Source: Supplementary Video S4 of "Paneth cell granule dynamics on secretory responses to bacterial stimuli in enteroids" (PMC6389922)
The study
The authors grow enteroids, closed three-dimensional cultures of mouse small intestinal epithelium (C57BL/6), and image Paneth cells live while applying stimuli either in the culture medium (basolateral side) or by microinjection into the lumen (apical side). Paneth cells sit at the bottom of crypt-like structures that protrude from the enteroid and contain granules about 1 µm across.

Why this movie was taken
It is the lumen injection of lipopolysaccharide (LPS) from Salmonella Typhimurium, 10 mg/mL in PBS; a separate movie shows PBS alone. Enteroids were at day 3-4 of culture, in Matrigel at 37 °C. Injection used a glass-type microneedle with its tip opened to 3-4 µm inner diameter. Single panel, greyscale differential interference contrast (DIC) on a confocal microscope; no fluorescent marker, granules are told apart by contrast. Acquired at 15 frames per second; the printed clock (h:mm:ss) runs from 0:00:00 to 0:01:18. The moment of injection is not stated. Scale bar 10 µm.

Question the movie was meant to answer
After LPS is introduced into the lumen, do the Paneth cells and their granules change, and if so, when and how?

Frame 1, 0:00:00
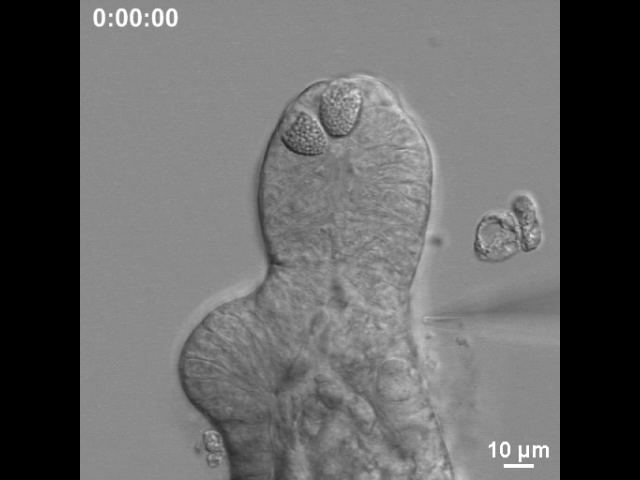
The enteroid is a closed epithelial sheet with its basal side facing the Matrigel and its apical side facing the lumen. Here a crypt-like bud about 55 µm wide extends from the main body, with a second, smaller bud beside it. Tall columnar cells line the bud, their lateral borders converging on a midline where the lumen is so narrow that the apical surfaces nearly meet. Two Paneth cells sit at the blind tip, each filled with tightly packed granules of roughly 1 µm that refract strongly enough to stand out in DIC. From other work, such granules hold α-defensins and lysozyme, released by exocytosis across the apical membrane when bacterial products or cholinergic signals raise the alarm.

The experiment asks whether LPS arriving from the luminal side, where bacteria would normally be met, triggers that release. Injection also adds fluid and pressure, hence the separate PBS movie.

The system now appears to be at rest and uninjected: the needle tip lies a few micrometres outside the basal surface below the bud's neck, and the epithelial outline is unbroken. Both Paneth cells are fully loaded, with no gaps among their granules. Rounded bodies in the main body are probably shed cells in the lumen.

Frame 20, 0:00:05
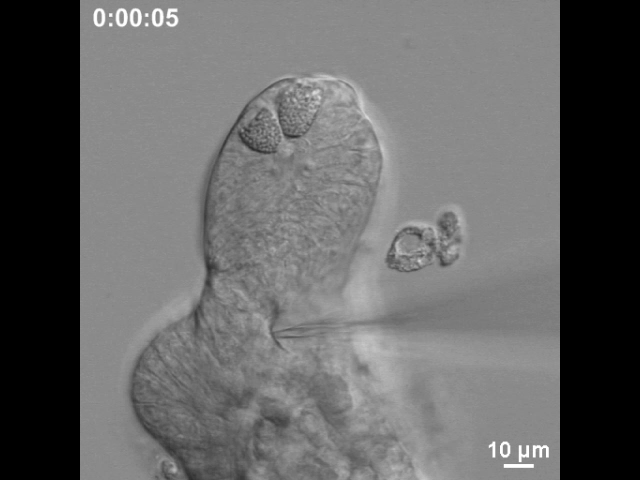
The epithelium is being mechanically loaded by the needle, with no visible secretory response yet. After a brief approach, between about 3 and 4 s the tip advances quickly through or against the neck wall, ending roughly one cell height in from the basal side, near the midline where the apical surfaces meet. The tissue ahead of it is pinched into a sharp, dark curved crease, so the tight cell sheet is probably being tented before it yields or has just been pierced. The bud leans away from the push and shifts together with the debris in the gel, since the Matrigel transmits the force.

LPS has probably not entered yet: the bud is no wider and its midline has not opened, as injected fluid should make it do. Both Paneth cells ride along passively and remain packed with granules. A small pale rounded feature now shows at their apical side, but the focal plane has shifted, so it cannot be called secretion.

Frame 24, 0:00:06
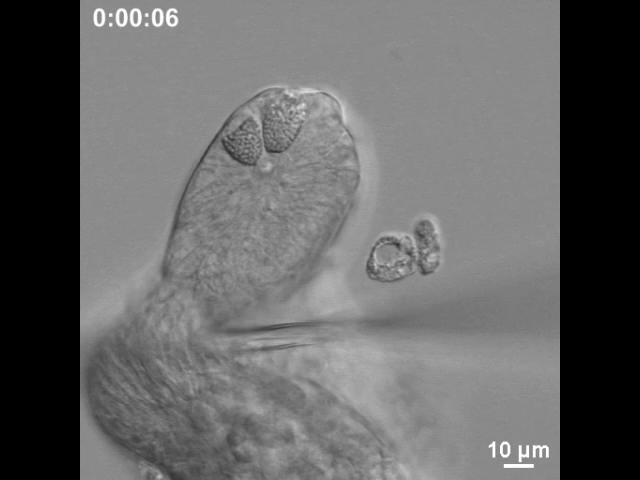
The epithelium is yielding as a coherent sheet to a deeper push, still with no sign of injected fluid or secretion. The needle advances about 20 µm, mostly early in the interval; the neck and smaller bud are carried roughly 15 µm ahead of it and rebound slightly once it slows. The Paneth-bearing tip moves much less, so the crypt bends at its neck, as expected if intercellular junctions and the surrounding Matrigel hold it elastically. The sharp crease has gone and a deep notch surrounds the needle. Piercing could have relieved the crease, but the wall may instead be indented and the tip out of focus, so luminal entry remains unproven.

The lumen is not visibly inflated, and both Paneth cells keep their size and dense granule packing through the deformation. The pale body at their apical side persists where the columnar cells converge, so it probably marks the narrow lumen or its contents rather than a fresh release.

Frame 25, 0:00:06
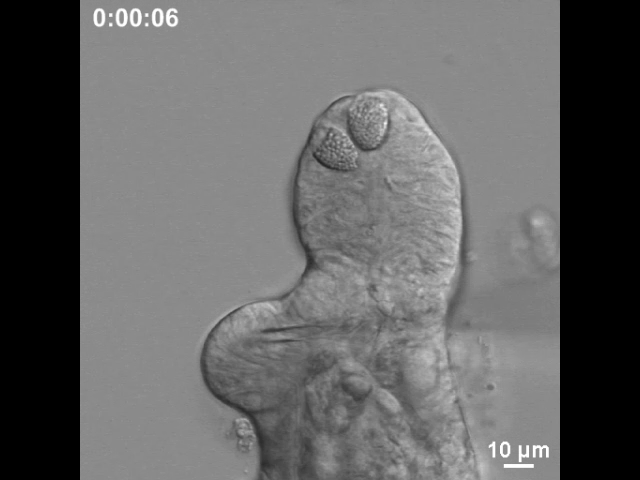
The epithelium has probably just been pierced, releasing the load that bent the crypt. In under a second the neck and smaller bud spring back 30-40 µm toward the needle's entry side, while the tip itself retreats only about 15 µm. The tissue has therefore slid along the shaft rather than simply following it. The deep notch is gone, and the tip now lies within the smaller bud, roughly one cell height from its far basal surface, so it is probably in or near the lumen. The earlier notch is thus better read as an indented, still largely intact wall. Debris in the gel recoils with the tissue, showing elastic energy stored in the Matrigel as well as the cell sheet.

Delivery of LPS is still unproven: the main bud remains about 55 µm wide and its lumen is not visibly inflated. Both Paneth cells ride back intact and densely granular. The pale apical body is no longer evident, but the focal plane has changed, so this says nothing about secretion.

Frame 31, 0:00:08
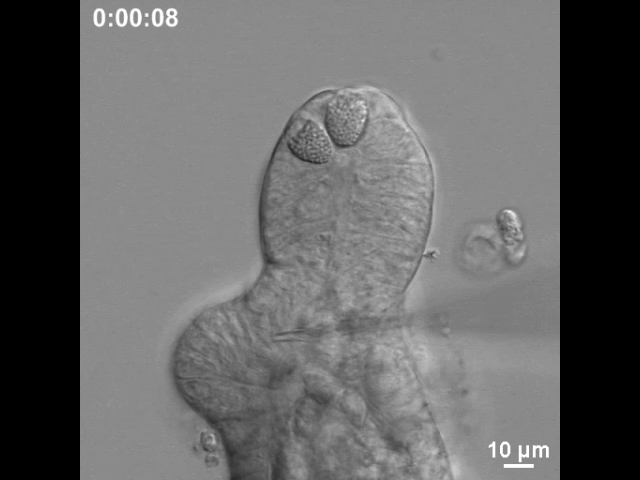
The epithelium is now holding around the needle with little distortion, and there is still no clear sign that LPS has been delivered. Tissue and gel debris moved together while the tip stayed almost in place, leaving it about 13 µm further back in the tissue, near where the lumens of the bud, the smaller bud and the main body probably meet. The wall is only slightly drawn in where the shaft crosses it, which supports piercing. The needle was out of focus for much of the interval, so its exact path is unknown.

A two-lobed body at the base of the crypt midline, probably a shed cell or other luminal content, came into view and disappeared as focus shifted; it is not evidence of ejected fluid. The bud remains roughly 55-58 µm wide with its midline closed. Both Paneth cells keep their size and tightly packed granules. The pale spot at their apical side reappears with refocusing, favouring pre-existing lumen over secretion.

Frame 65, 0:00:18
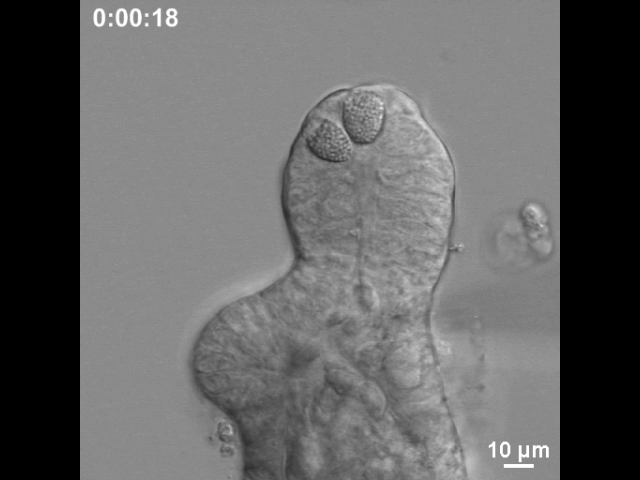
The epithelium has relaxed and then held still, with no sign yet that LPS has entered or that the Paneth cells are responding. Within about 2 s the bud, neck and neighbouring gel debris shift together roughly 7 µm toward the needle's entry side, and the neck wall smooths out where the shaft had drawn it in. The needle has therefore probably been pulled back or lifted, releasing its remaining push on the tissue and Matrigel. Only its blurred shadow remains outside the neck, so it may still be inside, above the focal plane.

With refocusing, the closely apposed apical surfaces form a thin slit along the crypt axis, ending at a drop-shaped body. This body keeps its place and size from 10 to 18 s, supporting resident luminal content rather than injected fluid. The bud remains about 57 µm wide and the slit does not open. Both Paneth cells stay full, with no granule-free gaps; without evidence of delivery, this cannot count as failure to respond to LPS.

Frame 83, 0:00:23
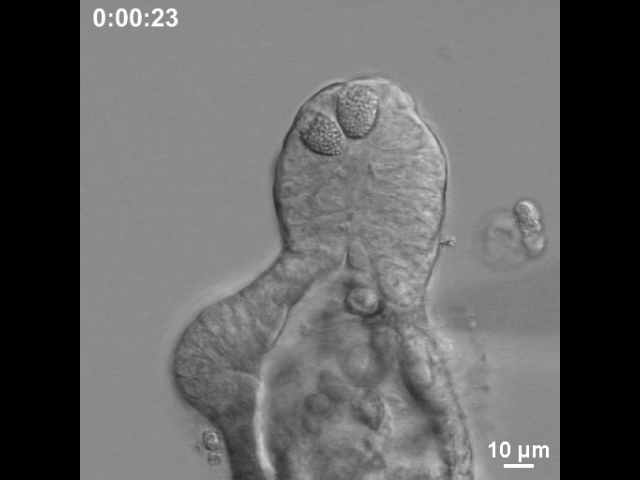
The lumen is being inflated by injected fluid, the first convincing sign that LPS solution has been delivered. A cleft appears at about 21 s where the two buds and main body meet, then within a second or so the apical surfaces peel apart into a cavity about 50 µm wide, still enlarging at 23 s. This is too fast for fluid secretion by the epithelium, so it supports the earlier suspicion that the tip stayed inside. The sheet yields as a whole: the smaller bud is pushed outward by about 7 µm, the opposite wall thins and its pale rounded cell is squeezed longer. Rounded bodies, probably shed cells, now lie in the opened lumen.

The main bud resists, staying about 57 µm wide with its slit closed beyond the base. LPS must therefore probably travel the remaining 35 µm or so largely by diffusion. Both Paneth cells shift only 2-3 µm with the tip and remain fully granular; no secretion is visible yet.

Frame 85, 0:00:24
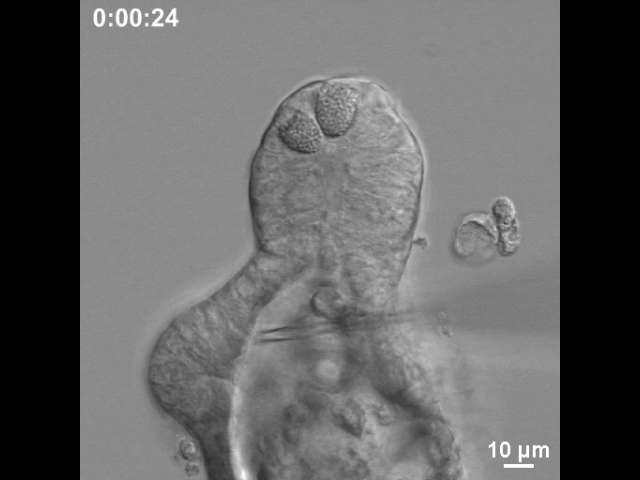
The needle tip is now directly seen in the inflated lumen, so the epithelium has been breached and the injection reaches the apical side, as suspected. The shaft crosses the cavity below the rounded body at the crypt base, and its tip advances until it meets, or lies just over, the apical surface of the wall leading to the smaller bud. Both buds and the gel debris are carried roughly 7-8 µm the same way, so the enteroid and Matrigel are again moving as one elastic body. Some of the tip's apparent advance may be refocusing.

The cavity does not clearly widen further, so delivery may have paused. The main bud stays about 57 µm wide with its midline closed, and the tip faces away from it, so LPS has no obvious direct flow path to the Paneth cells. Both cells keep their size, shape and packed granules, with no secretion visible about 2-3 s after inflation began.

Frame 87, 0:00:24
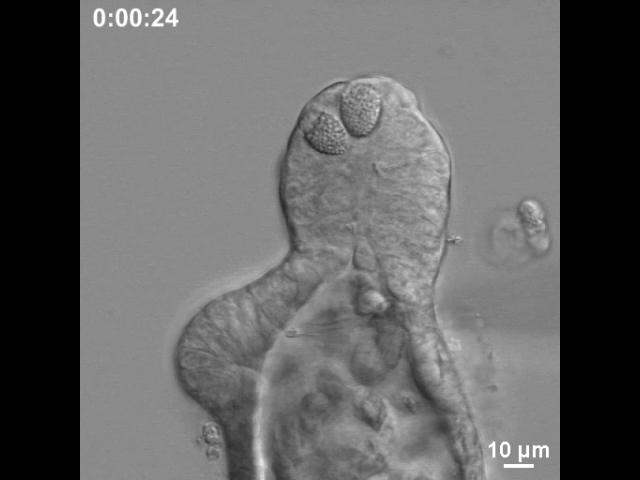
The epithelium is rebounding toward the needle's entry side as the needle is probably drawn back, with no new sign of injection or secretion. In under a second the tip and neck move about 10-11 µm together, the Paneth-bearing end about 9 µm, and a speck farther out in the gel only about 5 µm. This decline with distance fits elastic recoil of tissue and Matrigel around the needle better than a shift of the whole stage. The tip still lies against or over the apical surface near the smaller bud.

With refocusing, the entry-side wall appears as a continuous thin sheet, so puncture has caused no visible large tear. The cavity neither widens nor collapses, suggesting it largely holds its fluid. The drop-shaped body is again seen at the crypt mouth, where it might hinder LPS entering the closed midline. The bud remains about 58 µm wide, and both Paneth cells keep their outlines and packed granules; their sharper granules reflect focus.

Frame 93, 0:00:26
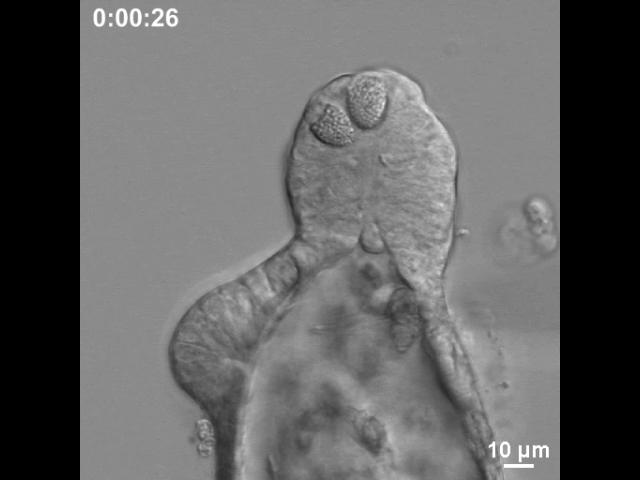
Delivery has probably resumed: injected fluid is stretching the epithelium of the main body from inside. Over about 1.5 s its opposite walls move apart, widening the cavity from roughly 65 to 80 µm, while the smaller bud shifts outward about 2 µm and the Paneth-bearing tip about 3 µm in its own direction. This divergence distinguishes inflation from the earlier needle-driven shifts, when the tissue moved as one. The wall leading to the smaller bud pulls away from the needle, leaving its tip free in the lumen, though part of this may be slight withdrawal.

The main bud again resists, staying about 57 µm wide with its midline closed. The drop-shaped body becomes broader and sits about 4 µm closer to the Paneth cells, so pressure is probably pushing on the crypt mouth without opening it. Both Paneth cells remain fully granular, with no secretion visible about 5 s after inflation began; how much LPS has reached their apical surfaces is unknown.

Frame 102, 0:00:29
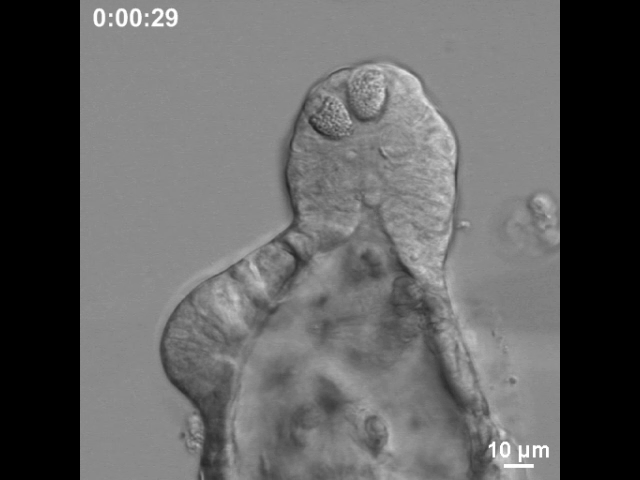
Injected fluid is still inflating the enteroid, and the pressure is now prising open the mouth of the Paneth-bearing crypt. The cavity gains roughly 5 µm in width while the smaller bud moves outward about 3 µm, the crypt tip moves 2-3 µm the other way, and gel debris on both sides is pushed apart. The needle tip stays almost in place, so this is inflation rather than traction.

The drop-shaped body is driven about 13 µm along the crypt axis, elongating and then appearing smaller and rounder, though defocus may contribute. Behind it, the apical surfaces separate into a wedge. This revises the earlier view that the mouth was resisting: it yields gradually over 2-3 s. Luminal fluid, presumably carrying LPS, now reaches to within about 25 µm of the Paneth cells, but the midline beyond remains closed and the bud stays about 56 µm wide.

Both Paneth cells ride outward still packed with granules. The slightly more irregular border of one could be defocus, so no secretion is evident.

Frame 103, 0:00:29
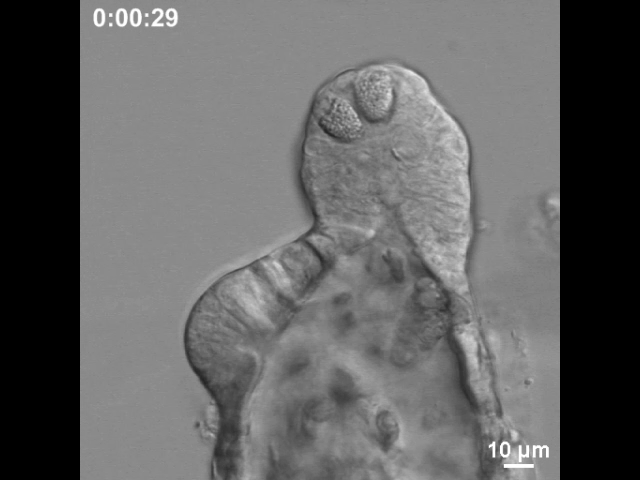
The enteroid is being pulled toward the needle's entry side, probably by partial withdrawal or sideways movement of the needle, rather than inflated further. In under a second the smaller bud moves about 8 µm, the neck about 7 µm and the main bud's lower flanks about 5 µm, while the Paneth-bearing tip moves only about 3 µm, so the crypt bends at its base again. Gel debris on both sides also shifts about 5 µm in the same direction, unlike the divergence seen during inflation. The smaller bud moves more than the opposite wall, so the cavity narrows slightly, perhaps from a small pressure loss, but it does not collapse.

The crypt mouth remains a fluid-filled wedge, displaced with the tissue but opened no further; the midline beyond still looks closed. The rounded body at its apex has left focus, and a clump of probable shed cells has come into view along the entry-side wall.

Both Paneth cells keep their size and dense granules, with no visible secretion about 8 s after inflation began.

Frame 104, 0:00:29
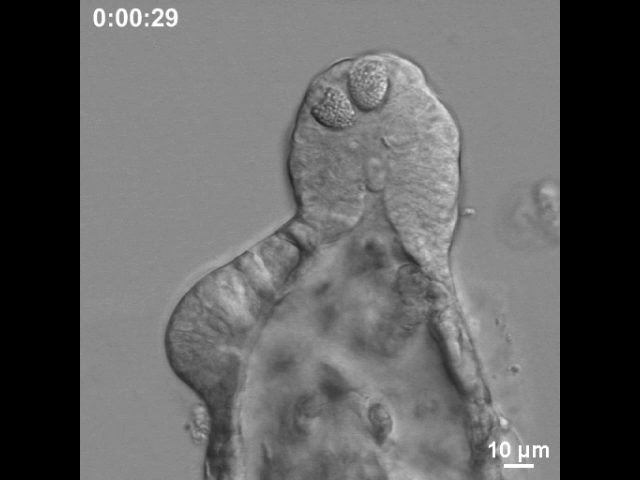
The needle has left the enteroid, and the released epithelium springs back. The blurred shaft that had stayed outside the entry-side wall since the first push is gone, so the pull just seen was almost certainly its withdrawal dragging on the wall, and injection is over. In under a second the smaller bud, the neck and debris in the gel beside the entry-side wall shift about 6-7 µm together, and the Paneth-bearing tip about 4 µm. Both walls of the cavity move the same way and its width barely changes, so this is elastic recoil of tissue and Matrigel, and the puncture does not visibly leak.

The wedge at the crypt mouth persists. Its apex is now seen to be filled by a rounded body about 7 by 11 µm, probably the same one that was driven inward earlier. It had only left focus, and may be plugging the closed midline, limiting how freely LPS reaches the Paneth cells.

Both Paneth cells keep their size and tightly packed granules; their crisper borders reflect focus, and no secretion is visible.

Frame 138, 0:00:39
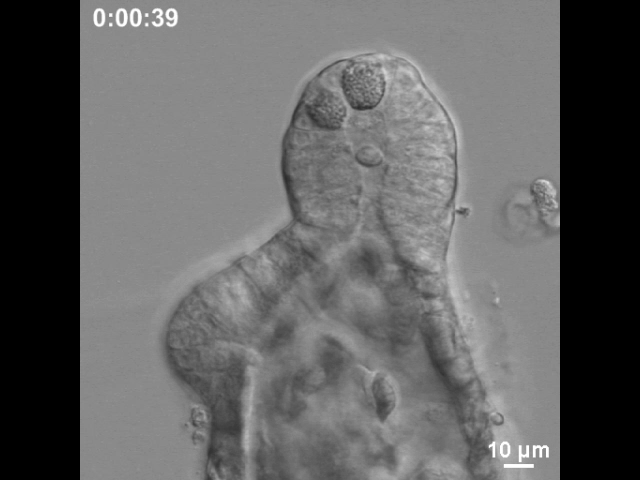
The pressurised main cavity relaxes into the Paneth-bearing crypt, and the crypt lumen now opens right up to the Paneth cells. With the needle gone, the cavity narrows by about 2 µm and a second, tailed body inside it drifts roughly 8 µm toward the crypt, slowing as it goes. Over about 5 s the rounded plug moves another 6 µm or so inward, turns from elongated to oval and then holds its place, with a narrow fluid channel behind it.

A change of focus at about 33 s helps to reveal what lies beyond the plug, but between about 34 and 37 s, without further refocusing, smooth borders sharpen on both sides. By 39 s they outline a pocket about 14 µm wide and 12 µm long, from the plug to the apical faces of both Paneth cells. The midline there has separated, with faintly textured material inside. LPS-bearing fluid may have passed the plug, or the walls may have parted around fluid already present.

The larger Paneth cell stays full; its profile looks shorter only at its basal end and only because of the refocusing. The smaller cell has lost sharp granules from the apical corner that meets the pocket. A second slight refocusing came at the same moment, so early release is possible but not shown.

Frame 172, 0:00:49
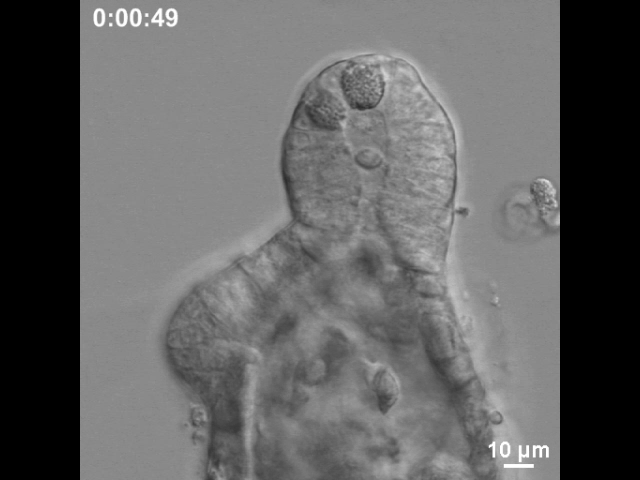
The enteroid has settled mechanically, but the Paneth end of the crypt is still changing. The epithelium holds the injected fluid: the main cavity keeps its width to within half a micrometre, the bud stays about 58 µm wide, and the tailed body in the cavity drifts only another 2 µm toward the crypt as the flow dies away. The plug has stopped moving inward and slips back by about 1 µm.

The pocket between the plug and the Paneth cells is now nearly 15 µm wide and slightly longer. It is better read as the opened crypt lumen than as an overlying cell, because its borders run from the Paneth cells' apical faces down to the plug. LPS could therefore act directly on their apical membranes, provided it has passed the plug.

The larger Paneth cell remains full. In the smaller one, a pale gap without granules opens at the apical corner facing the pocket and deepens to about 2-3 µm, mostly while focus is steady. This is where exocytosis should remove granules first, so it is the best candidate so far for a secretory response, about 28 s after inflation began. Only a few granules would be involved, and drift of the cell out of the focal plane could still contribute.

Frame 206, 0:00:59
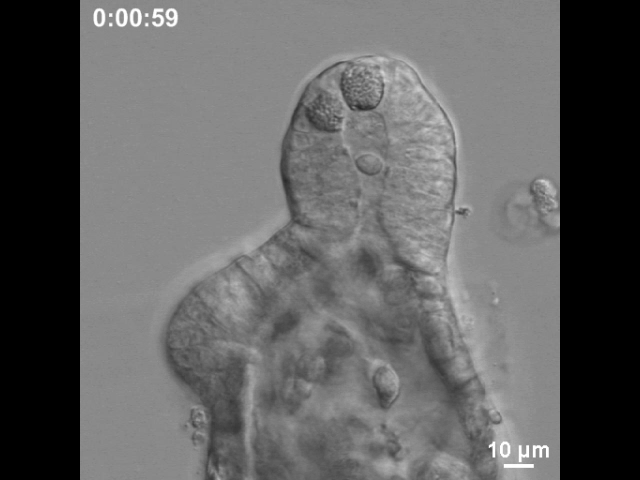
The crypt lumen in front of the Paneth cells is enlarging and its plug is moving out toward the mouth, although no more fluid is being injected. The plug drifts about 2 µm over the 10 s, a little faster than before. Behind it the pocket lengthens to about 14 µm and widens slightly to about 15 µm, while the bud and main cavity keep their widths. Closure of the crypt walls behind the plug would narrow this space, so it does not fit. The pocket must be gaining fluid or material: secretion by the Paneth cells or their neighbours, or seepage past the plug, are both possible.

The gap at the smaller Paneth cell's apical corner deepened further, to about 3 µm, before focus changed at about 56-57 s. After that refocusing, which sharpens both cells, its corner still looks broken, with pale clefts between the last granules. Focus alone therefore does not remove the change, though this plane shows more granules there. Loss of a few apical granules is plausible. The larger cell shows closely packed granules, with no gap and no further loss of length, about 38 s after inflation began.

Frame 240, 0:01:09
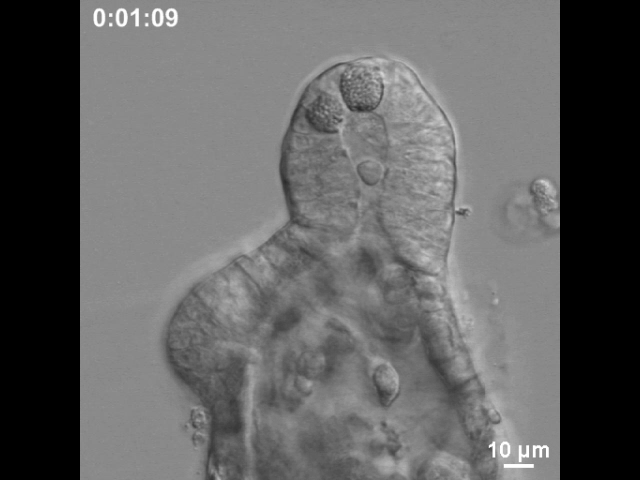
The lumen in front of the Paneth cells keeps filling, and the plug is carried further out ahead of it. The plug moves outward by nearly 3 µm, bringing its total return to about 5 µm, and its oval outline becomes rounder and tapers toward the mouth as the soft body enters the narrower channel. The pocket behind it is now about 16 µm long and nearly 16 µm wide, against 12 by 14 µm at 39 s. The crypt walls there are moving apart, not closing, so the plug is not being squeezed out from behind by wall recoil.

The whole bud also settles about half a micrometre toward the main body, and the main cavity is almost unchanged, so pressure there falls at most slightly. A local gain of fluid in the crypt fits best. Its source is not seen: released granule contents drawing in water, ion-driven fluid secretion by crypt cells, and leakage around the plug outside the focal plane all remain possible.

The smaller Paneth cell still has a small gap at its apical corner, now closing in outline as the neighbouring edge rounds off. The larger cell remains packed with granules about 48 s after inflation began, so any release is small and local.

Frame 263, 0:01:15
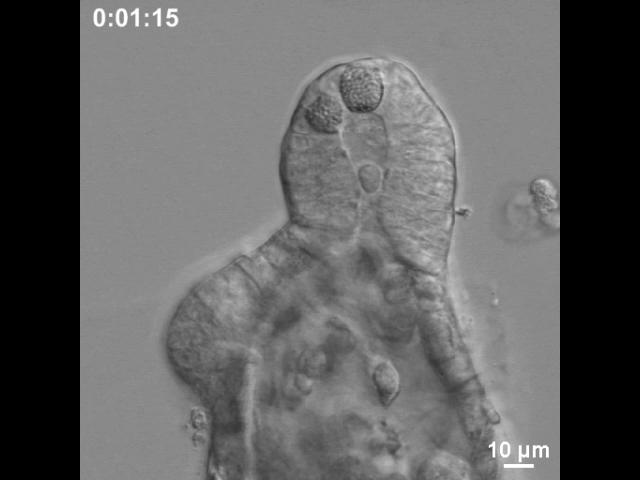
The crypt lumen in front of the Paneth cells goes on expanding, and the plug moves out with it. The plug advances another 2 µm or so toward the mouth, a total return of about 7 µm. It stretches along the crypt axis from roughly 8 to 10 µm while narrowing by about 1 µm, as a soft body, probably a shed cell, would when pushed into the narrower channel. The pocket behind it lengthens to nearly 17 µm without narrowing.

Its pace has not slowed; it is at least as fast as when the return began. Passive recoil should fade, so this supports continuing accumulation of fluid or material behind the plug. The main cavity and the tailed body in it barely move, so any pressure loss there must be small.

The larger Paneth cell keeps its size and dense granules about 54 s after inflation began. The smaller cell's apical corner has rounded off without a change of focus: its edge there now lies behind the line the granules first filled, rather than being restored. That fits a slight loss of apical granules, or compression of the cell by the widening lumen. No wholesale degranulation is visible.

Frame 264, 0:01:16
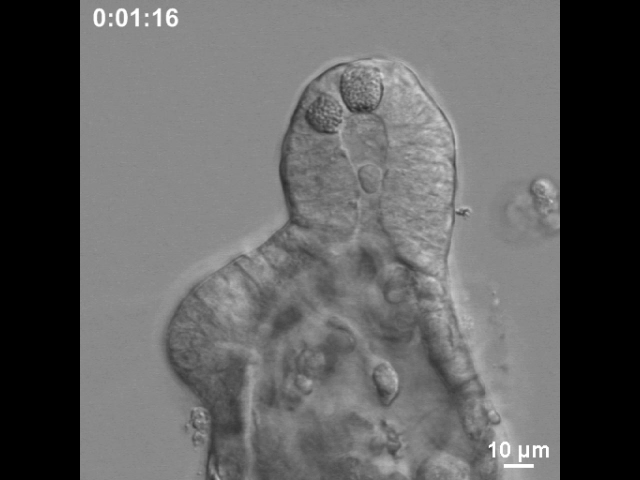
The enteroid did not measurably change in this fraction of a second: a small shift of focus accounts for nearly all the difference. The plug, main cavity, tailed body and bud outline stay in place. At its recent pace the plug would move only about a tenth of a micrometre, so this does not show that its return has ended.

The refocusing sharpens both apical borders below the plug, so the crypt mouth still appears to hold a channel about 7 µm wide. Luminal fluid can therefore reach the plug from the main cavity, but exchange past it remains unproven. The tailed body trails a thin strand toward other luminal debris, perhaps mucus or a remnant of a shed cell, which may tether it.

In this slightly different plane the smaller Paneth cell has a smooth, rounded outline and crisp, closely packed granules. Focus therefore affects how broken its apical corner looks, but it cannot explain the gap that deepened earlier at a fixed focus. About 55 s after inflation began, both cells still hold most of their granules.

